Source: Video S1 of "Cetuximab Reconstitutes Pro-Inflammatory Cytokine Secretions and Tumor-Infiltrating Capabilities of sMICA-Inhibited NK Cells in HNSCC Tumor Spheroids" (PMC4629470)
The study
The authors take natural killer (NK) cells, blood plasma and tumor cells from the same patients with relapsed head and neck squamous cell carcinoma (HNSCC). They study how soluble factors in the plasma (sMICA and TGF-β1) and the anti-EGFR antibody cetuximab bear on NK cell killing, cytokine release and entry into tumor spheroids grown from the patients' primary tumor cells.

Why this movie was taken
It follows one HNSCC spheroid, not coated with cetuximab, together with NK cells from the same patient treated with patient plasma high in sMICA and TGF-β1. (The methods describe the NK cells as freshly isolated and non-stimulated; elsewhere activated cells are used, so their activation state is unsure.) Transmitted-light time-lapse, single greyscale panel, no fluorescent marker. The NK cells are the smaller rounded cells; the spheroid is the large cell cluster. Total time 24 h; frame interval and scale not given. No clock or scale bar is visible in the sample frames; the opening title card fades over the image.

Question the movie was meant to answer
How do the plasma-treated NK cells move and behave around the tumor spheroid over 24 h, and what happens to the spheroid?

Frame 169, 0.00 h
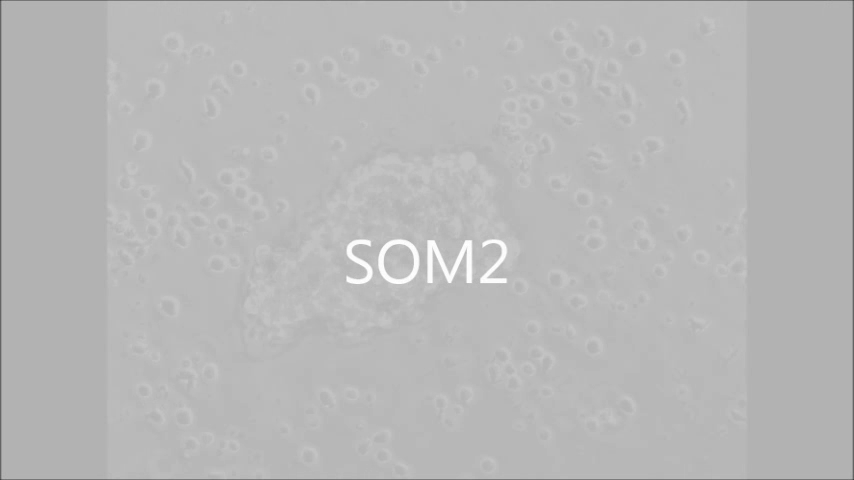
A natural killer (NK) cell finds a tumor cell by crawling and probing, and the balance of activating and inhibitory receptors then decides whether it releases perforin and granzymes across the contact. One activating receptor, NKG2D, recognises stress ligands such as MICA on carcinoma cells. In other work, shed sMICA and TGF-β1 both lower NKG2D on NK cells, and TGF-β1 also dampens their activation. Here the NK cells have met patient plasma high in both factors, and without cetuximab on the tumor cells they lack that antibody as a bridge to CD16. The test is whether they can still reach, enter and damage a spheroid from the same patient.

At the start the tumor cells hold together as one compact, irregular, elongated mass with a knobbly but continuous border, so they are probably still well adhered to each other. The NK cells lie mostly apart from it, singly or in loose groups, and have not gathered as a ring at its edge. Many are round, but a few are elongated or bent, which suggests polarised, crawling cells, although one still frame cannot show movement. The fading title card veils part of the spheroid, and without labels any NK cells already inside it could not be told from tumor cells.

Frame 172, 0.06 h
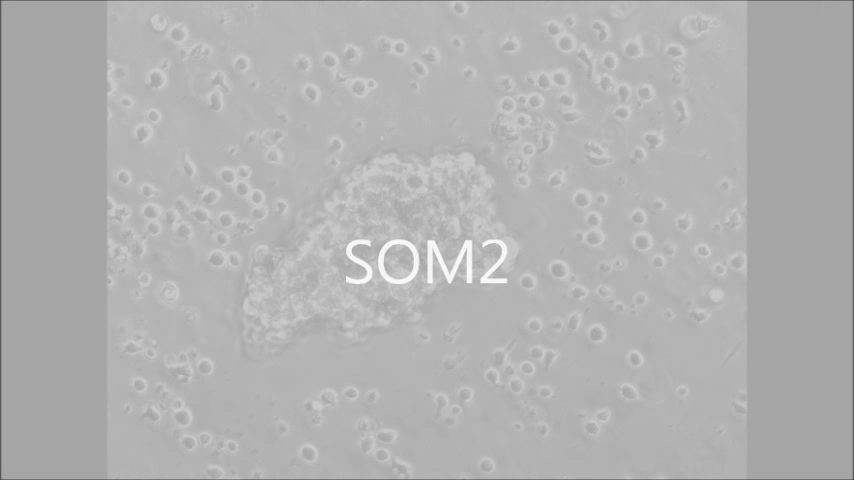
The NK cells are being carried past the tumor as a loose crowd, while some reshape. Within about three minutes cells beside both ends of the spheroid shift together by roughly a quarter of a cell width, from its lower-flank side toward its upper-flank side, and the spheroid does not go with them. The shared direction on opposite sides of the tumor fits slow fluid flow moving loosely attached cells better than crawling or chemotaxis, though a common cue cannot be excluded. Cells above the upper flank hardly move, so some already grip the floor.

One spindle-shaped cell in the cluster off the tapered end draws most of its body into a rounded front with a thin tail, like a lymphocyte's uropod. Another becomes bean-shaped. Such changes within minutes probably reflect actin and myosin, so the plasma has not immobilised every cortex. A few cells turn pale or carry a wide halo; they may be floating above the focal plane, or swelling. No ring forms, and the spheroid keeps its outline as the title clears.

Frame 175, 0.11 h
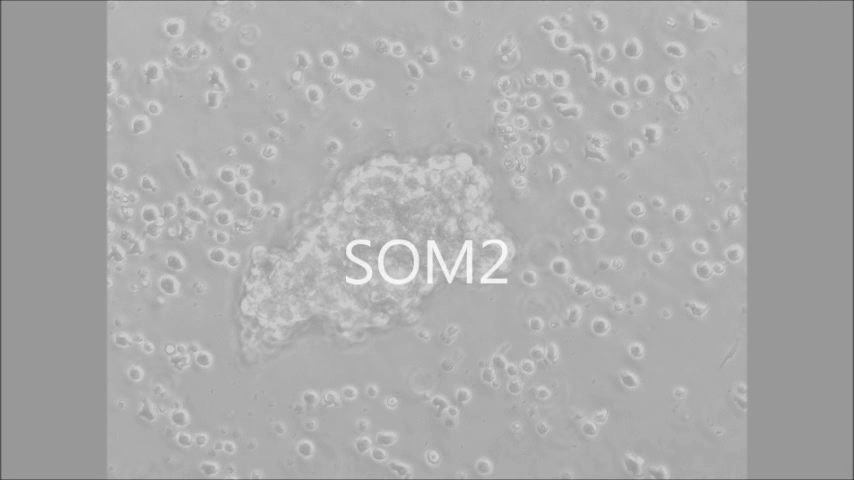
The NK cells keep drifting together along both ends of the spheroid, still parallel to the tumor rather than into it, and settled cells reshape as they go. In three minutes the typical shift is a fifth of a cell width, again toward the upper-flank side at both ends, which supports flow over self-directed migration. In the cluster off the tapered end, a tailed cell stretches into a thin spindle with a small knob at its rear and stays almost in place; nearby rounded cells become angular or triangular. Actin pushing out the edge and myosin pulling in the rear probably cause this, so the motility machinery works even where the travel is passive.

Pale, haloed cells near the tapered end and farther off give way to compact, dark ones, which fits cells landing from the medium better than swelling and failing membranes. Small bright beads appear beside a few clustered cells, perhaps blebs or fragments, so some death remains possible. The spheroid keeps its border, with no gathering of NK cells or clear tumor-cell loss.

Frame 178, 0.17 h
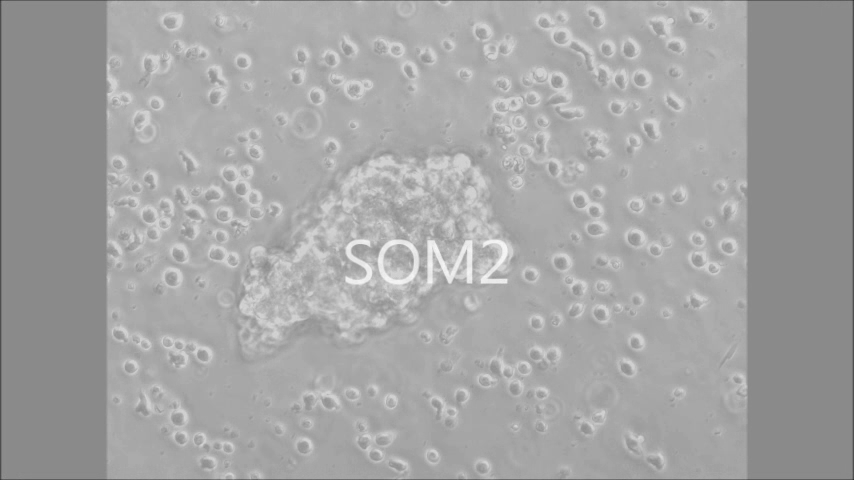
The NK cells go on drifting past the ends of the spheroid while individual cells reshape, so displacement and polarity look unrelated. Round cells travel with the crowd, whereas the spindle-shaped cell in the cluster off the tapered end nearly keeps its place and only becomes knobbier. A cell driven by its own actin should move along its long axis; round cells all moving the same way are more simply carried by the medium. A pair close to the tapered end stays near the tumor without entering it. At the outer edge of the cluster one cell now shows a drawn-out tail, so some cortices are active.

Pale rings vanish and reappear at new sites. These are probably cells still drifting above the focal plane, a better explanation than swelling. One bright bead gives way to a small round cell, weakening the bleb reading. A clump of ragged, granular cells by the spheroid's upper shoulder does not drift at all; it is stuck down and may be dead. The spheroid border holds, with no sign of killing.

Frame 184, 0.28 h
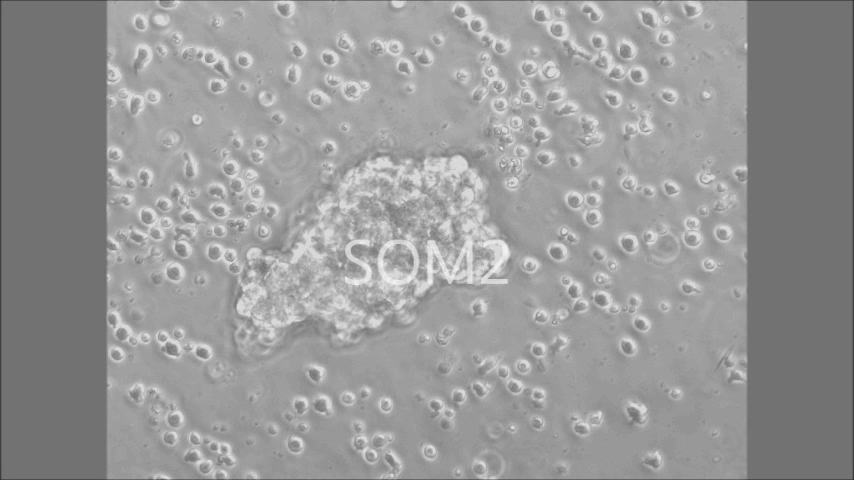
The plasma-treated NK cells are swept further along the tumor while more of them reach the dish floor. In these seven minutes cells off the blunt end move about half a cell width toward the upper-flank side, those off the tapered end a little less, and about a third of the tracked cells exceed half a width. The spheroid itself shifts only slightly, with the dish, so the NK movement is real and not just field drift. Its common direction points to fluid flow acting on weakly attached cells.

Two cells become compact and dark on ground beside the spheroid's long lower flank: one passes from absent to bright to dark, the other from pale to dark. That fits settling from the medium, so cells that appear on empty ground may have sunk or been carried there. The spindle in the cluster off the tapered end gathers its body into a club-shaped end behind a thin tail, probably polarised by actin and myosin with too little traction to travel. The tumor border remains intact, with no sign of entry or killing.

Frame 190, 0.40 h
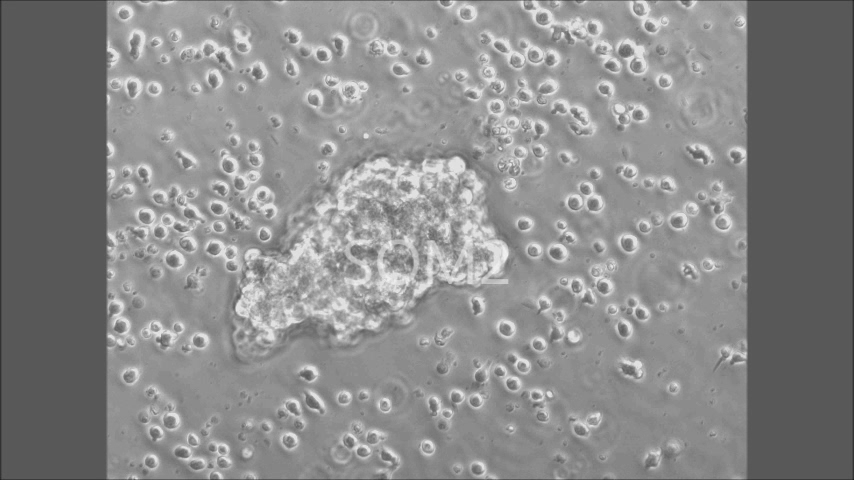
The shared drift of the NK cells is now at its clearest. Off both ends of the spheroid they move about half a cell width in seven minutes, nearly all toward its upper-flank side. Ragged clumps, round cells and pairs travel alongside each other at similar speed, which crawling cells of such different shapes would hardly do. Flow of the medium is the likely cause. The stream runs past the tumor, so it brings cells alongside it without pressing them in. Some cells already stay put within the stream, so grip differs from cell to cell.

Settling continues: below the lower flank one cell goes from absent to bright to compact and dark. Farther below, a rounded cell draws out into a pointed spindle with little net travel, so its cytoskeleton can still polarise it. A tailed cell becomes ragged and knobbly, and a many-lobed body comes into view; ruffling, small clumps landing or early blebbing could explain these. The tumor cells keep a continuous border; I see no clear NK entry or cell loss.

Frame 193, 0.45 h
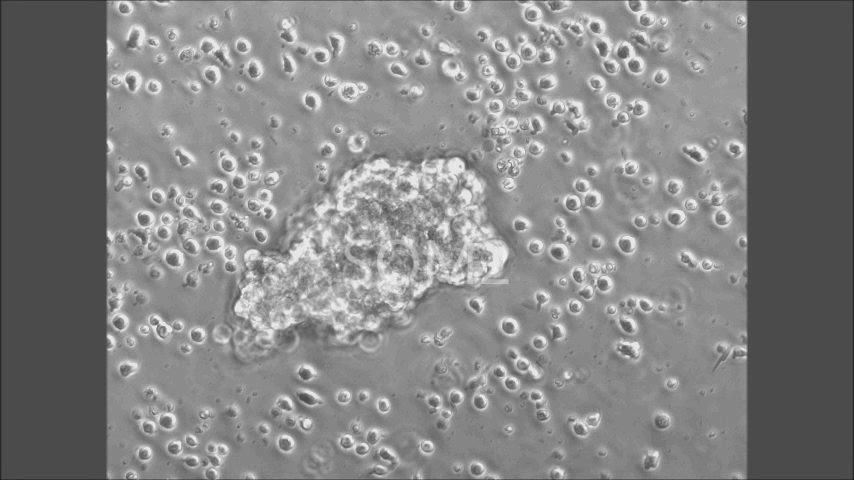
The NK cells are still carried past the tumor's ends in a common direction, and those that reshape do so reversibly, which makes early death less likely for the ragged cells I flagged before. A knobbly cell rounds up into a compact body with one small lobe, and the elongated, many-lobed one smooths at one end while its lobes persist at the other. Ruffles driven by actin and pulled back by myosin would smooth out like this; apoptotic blebbing usually ends in fragments. The pointed spindle below the lower flank also shortens and thickens in place.

Settling continues too: two bright cells on open ground become darker and more compact as they land. Several pale, ring-like cells now show along the spheroid's lower flank and beside the lower corner of its tapered end. They are probably NK cells coming down against the tumor, though loosely held or swelling tumor cells would look alike. If they are NK cells, gravity and flow rather than chemotaxis could have brought them. The main tumor border remains continuous, with no clear entry or killing.

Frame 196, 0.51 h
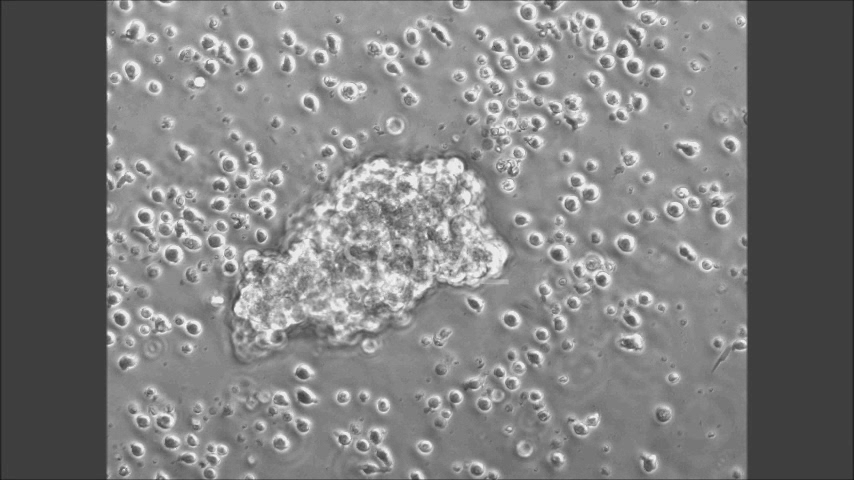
The NK cells keep arriving from the medium and sliding past the tumor's ends together, by up to a quarter of a cell width in three minutes. Within this shared drift some cells reshape: in the cluster facing the tapered end, a bent, angular cell draws out into a thin spindle, and a rounded one stretches into an irregular, upright body. Both stay among their neighbours, so actin and myosin are probably changing cell shape without giving either cell a course of its own.

At the tapered end, the isolated pale ring disappears and leaves no compact cell in its place. My reading that it was coming down against the tumor now looks weak, as it probably drifted past in the same flow. The pale cells beside it remain joined to the mass as a raised lobe; they could be tumor cells or attached NK cells. A faint, blurred group now lies below this end, probably more cells still suspended, and a bright doublet nearby could be floating debris. The main tumor border holds, with no clear entry or killing.

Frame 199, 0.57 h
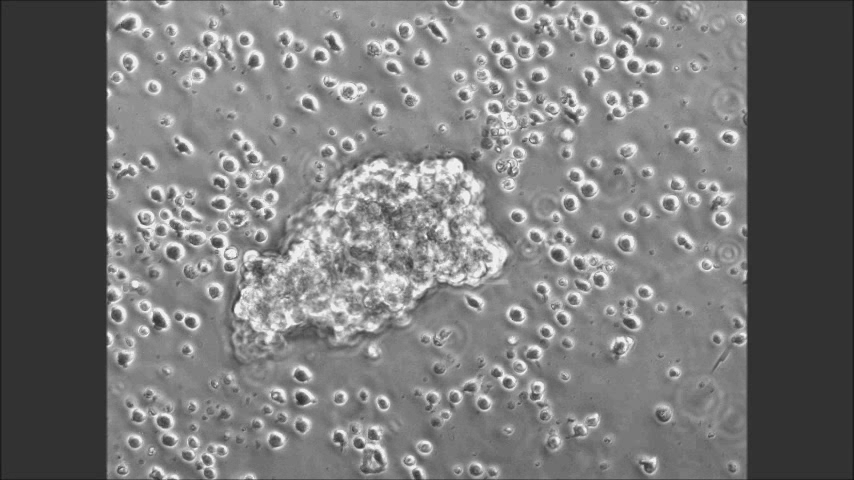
The NK cells are still sinking out of the medium, and some land close to the tumor while the crowd around them slides along both its ends. Beside the tapered end, the bright doublet I called possible debris is replaced by a compact, dark round cell in nearly the same place, so it was more likely a cell about to land. The blurred group below this end also sharpens into small, separate cells, supporting the idea that they were suspended.

Cells on the floor keep pulling in and reshaping: in the cluster off the tapered end a triangular cell shortens into an oval with a knob, and a thin spindle retracts to a short bent body, probably through myosin contraction. They move only as their neighbours do. One ragged cell there becomes rounder, paler and granular inside a clear rim. That could be membrane failure and swelling, or just spreading; only its persistence would tell. A neighbour touching or nearly touching the tumor's end turns bright, probably by rounding or lifting. The spheroid border holds, without clear entry or killing.

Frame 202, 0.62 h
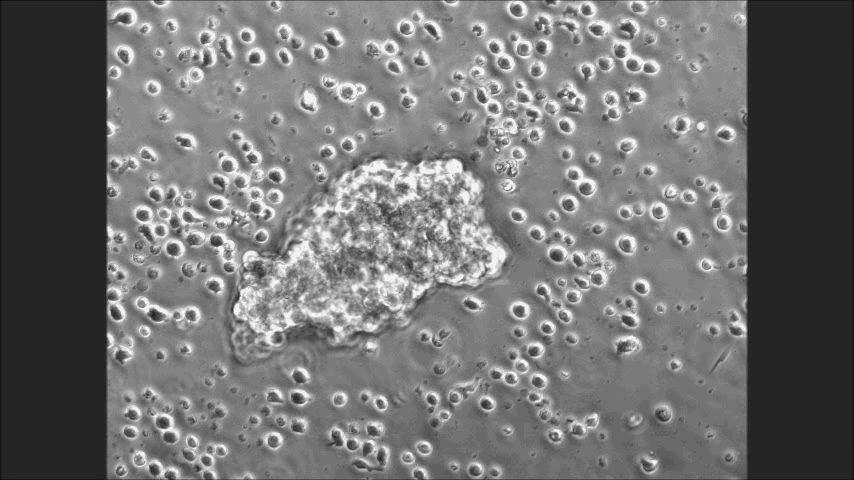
The plasma-treated NK cells keep reshaping and landing, and their shared slide past the tumor continues more slowly, by an eighth of a cell width off the blunt end and less off the tapered end. A large round NK cell in the open field moves by about half its width until it lies beside a smaller cell. Because its neighbours that move do so in the same direction, flow is a likelier cause than its own crawling; others near it hold their places, so attachment is uneven. A bilobed cell there thickens, and below the lower flank another stretches into a long, bent body, probably through actin remodelling.

Two cells I flagged last time look compact and dark again: the granular one in the cluster and the bright one by the tumor's tapered end. That argues against membrane failure and for reversible rounding or lifting. A compact cell newly sits below the flank, probably settled. A dark, round body also appears at the spheroid's lower corner; it could be an attached NK cell or a tumor cell. The border otherwise holds, without clear killing.

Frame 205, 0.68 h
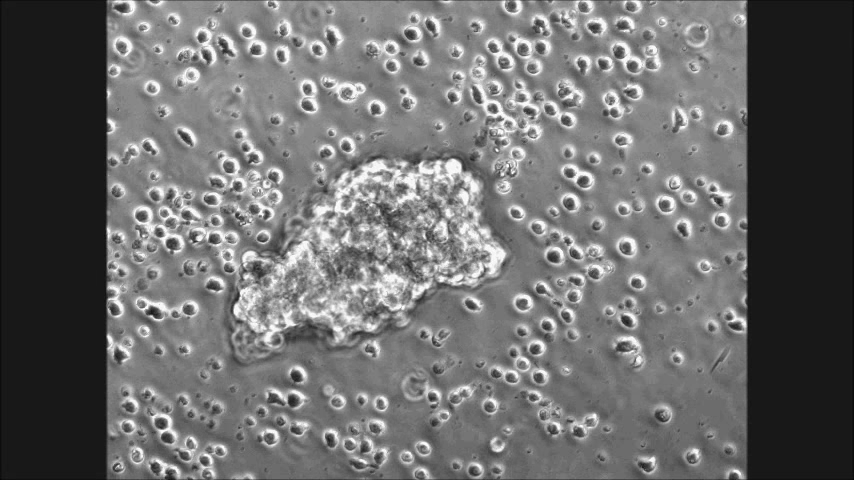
The NK cells are still landing and changing shape, and the shared drift past the tumor has weakened to about an eighth of a cell width in three minutes, with no sign of recruitment to the tumor. More cells are probably taking hold of the floor, or the flow itself is dying down. Above the spheroid's upper flank, one bright, merged body resolves into two compact, dark cells, and just below the lower flank a pale cell darkens in place. Both fit settling from the medium. Large blurred rings over open ground are probably further cells still suspended.

On the outer side of the cluster off the tapered end, a lumpy cell smooths into a pointed spindle, another reversible reshaping, probably by cortical actin and myosin. Within the cluster, one dark, elongated cell becomes pale and lobed, and a smooth oval one turns granular. Ruffling or early damage could explain either, and similar changes have reversed before. A beaded, granular clump persists nearby, more suggestive of dead cells or debris.

The tumor border holds, including the round body at its lower corner, with no clear entry or killing.

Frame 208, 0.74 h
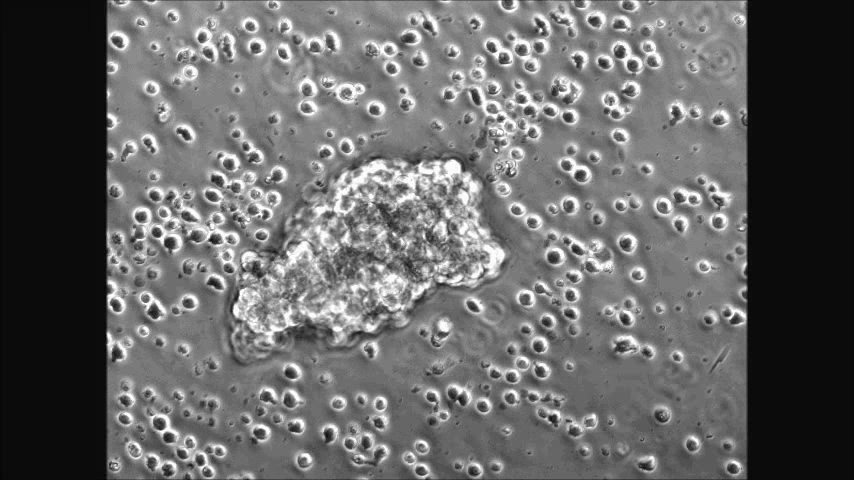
The NK cells are still landing and pairing up loosely, while the slow drift past the blunt end goes on and that past the tapered end almost stops. In the open field off the blunt end, two pale cells become compact and dark and now lie side by side. Such pairs form among cells that travel together, so they need not have crawled to meet. Below the lower flank, a granular pair darkens likewise, and a new compact cell sits on previously empty ground. Fresh blurred rings and a bright body near the flank are probably cells still suspended.

Nearer the tumor, two NK cells draw slightly closer together, but a tailed neighbour keeps its shape and place, so weak crawling cannot be separated from jostling. Farther out, the pale companion of a large ragged cell turns dark and shifts around its side; it may have landed or rolled while loosely held.

Among granular cells there, a thin, grey, rounded body appears. It could be a spreading cell or the ghost of a lysed one, so some death remains possible. The tumor border shows no clear entry or killing.

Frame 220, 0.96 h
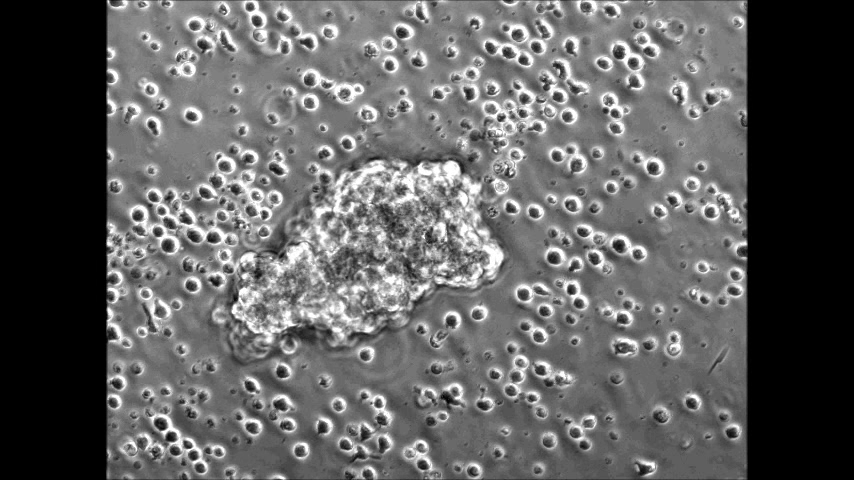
Off the blunt end, a minority of the plasma-treated NK cells still stream past the tumor, and the farthest cover about two cell widths in a quarter of an hour. Their steady steps could suggest actin-driven migration, but several unrelated cells, mostly round, take the same heading alongside the spheroid at the same time. Passive carriage of loosely held cells is therefore the better reading. About two thirds of the cells move less than half a width, probably because they now grip the floor, and off the tapered end the drift has nearly stopped. Elsewhere a cell closes the gap to a small cluster and stays there.

The granular clump farther from the tumor loosens into separate, elongated bodies after a blurred one arrives, so my reading of it as mostly debris looks too simple. The grey "ghost" vanishes within minutes; it was probably a suspended cell rather than a lysed one.

Below the lower flank, the bright body becomes compact and dark, another landing. A ring-edged cell appears against the tumor's lower border, probably an NK cell arriving from above. The tumor border otherwise holds, without clear entry or killing.

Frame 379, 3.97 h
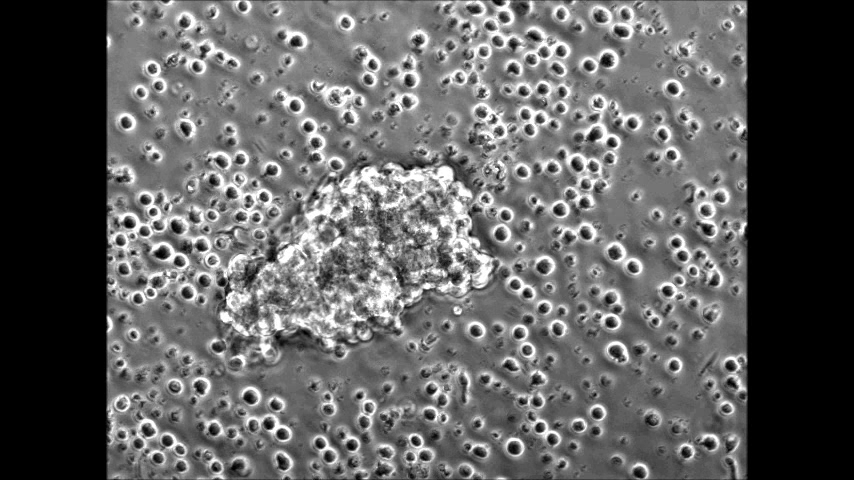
The stream of NK cells dies away over these three hours, leaving them scattered on the floor around the tumor. Off the blunt end they move more than a cell width in the first 45 minutes, a quarter of a width in the next, and hardly at all after that. This decay fits settling, growing grip or flow that is running down. Landing has mostly finished.

A few cells end up next to the tumor. Two round ones below the tapered end edge up to its lower corner and reach it by about 3.9 h. Another large round cell slides along the blunt end and stops about one cell width short of the border. All three stay round, so drift or weak crawling fits better than strong polarised migration. No ring forms. Most NK cells are now round, with fewer spindles than before; the plasma could contribute, but no control is shown here.

A granular clump by the spheroid's shoulder and a swollen granular cell above its upper flank have not changed since the start, so both are probably dead or dying.

The spheroid keeps its size, but its border becomes scalloped, probably as surface tumor cells round up. At its lower corner, the blurred lobe resolves into separate round cells, either loosened tumor cells or attached NK cells. Entry and killing remain unproven.

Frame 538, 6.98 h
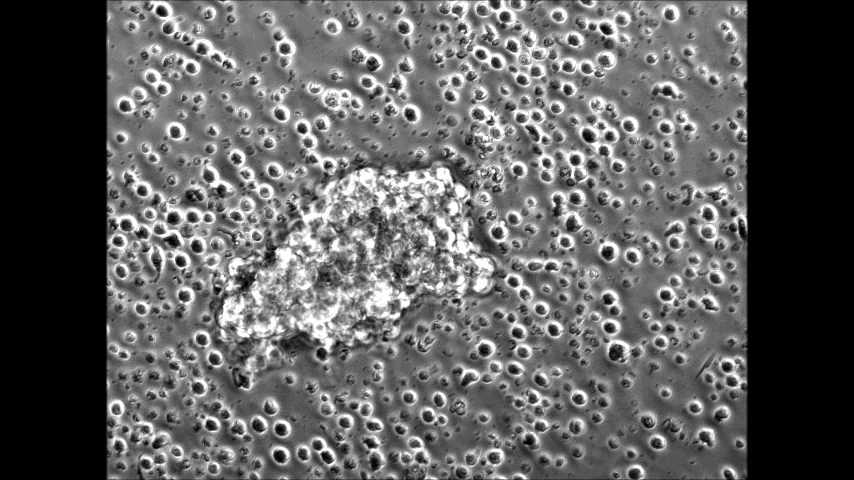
One plasma-treated NK cell now does what the others have not: it polarises, crawls to the tumor and attaches. Below the lower corner of the tapered end, a round cell becomes lobed at about 5.6 h, stretches into a spindle pointing at the spheroid by 6.2 h, then moves about one and a half cell widths and touches the corner cells by 6.9 h. It changes shape and advances along its own axis while its neighbours take other courses, so this is probably true actin-driven migration. What guides it is unknown, and contact alone does not show a killing synapse.

It is an exception. Over these three hours a typical NK cell moves about a third of its width, and those near the spheroid as a group get no closer. The two round cells at the lower corner stay there unflattened. The large cell off the blunt end becomes angular and low between about 4.5 and 6 h, then rounds up again with a gap still left to the tumor. In the cluster facing the tapered end, an angular cell stretches into a long, tailed spindle without leaving its neighbours.

The large cell far from the tumor turns ragged, and more small granular bodies lie between the cells, perhaps debris from dying NK cells. The spheroid keeps its scalloped border; the corner cluster looks darker and more ragged, but killing remains unproven.

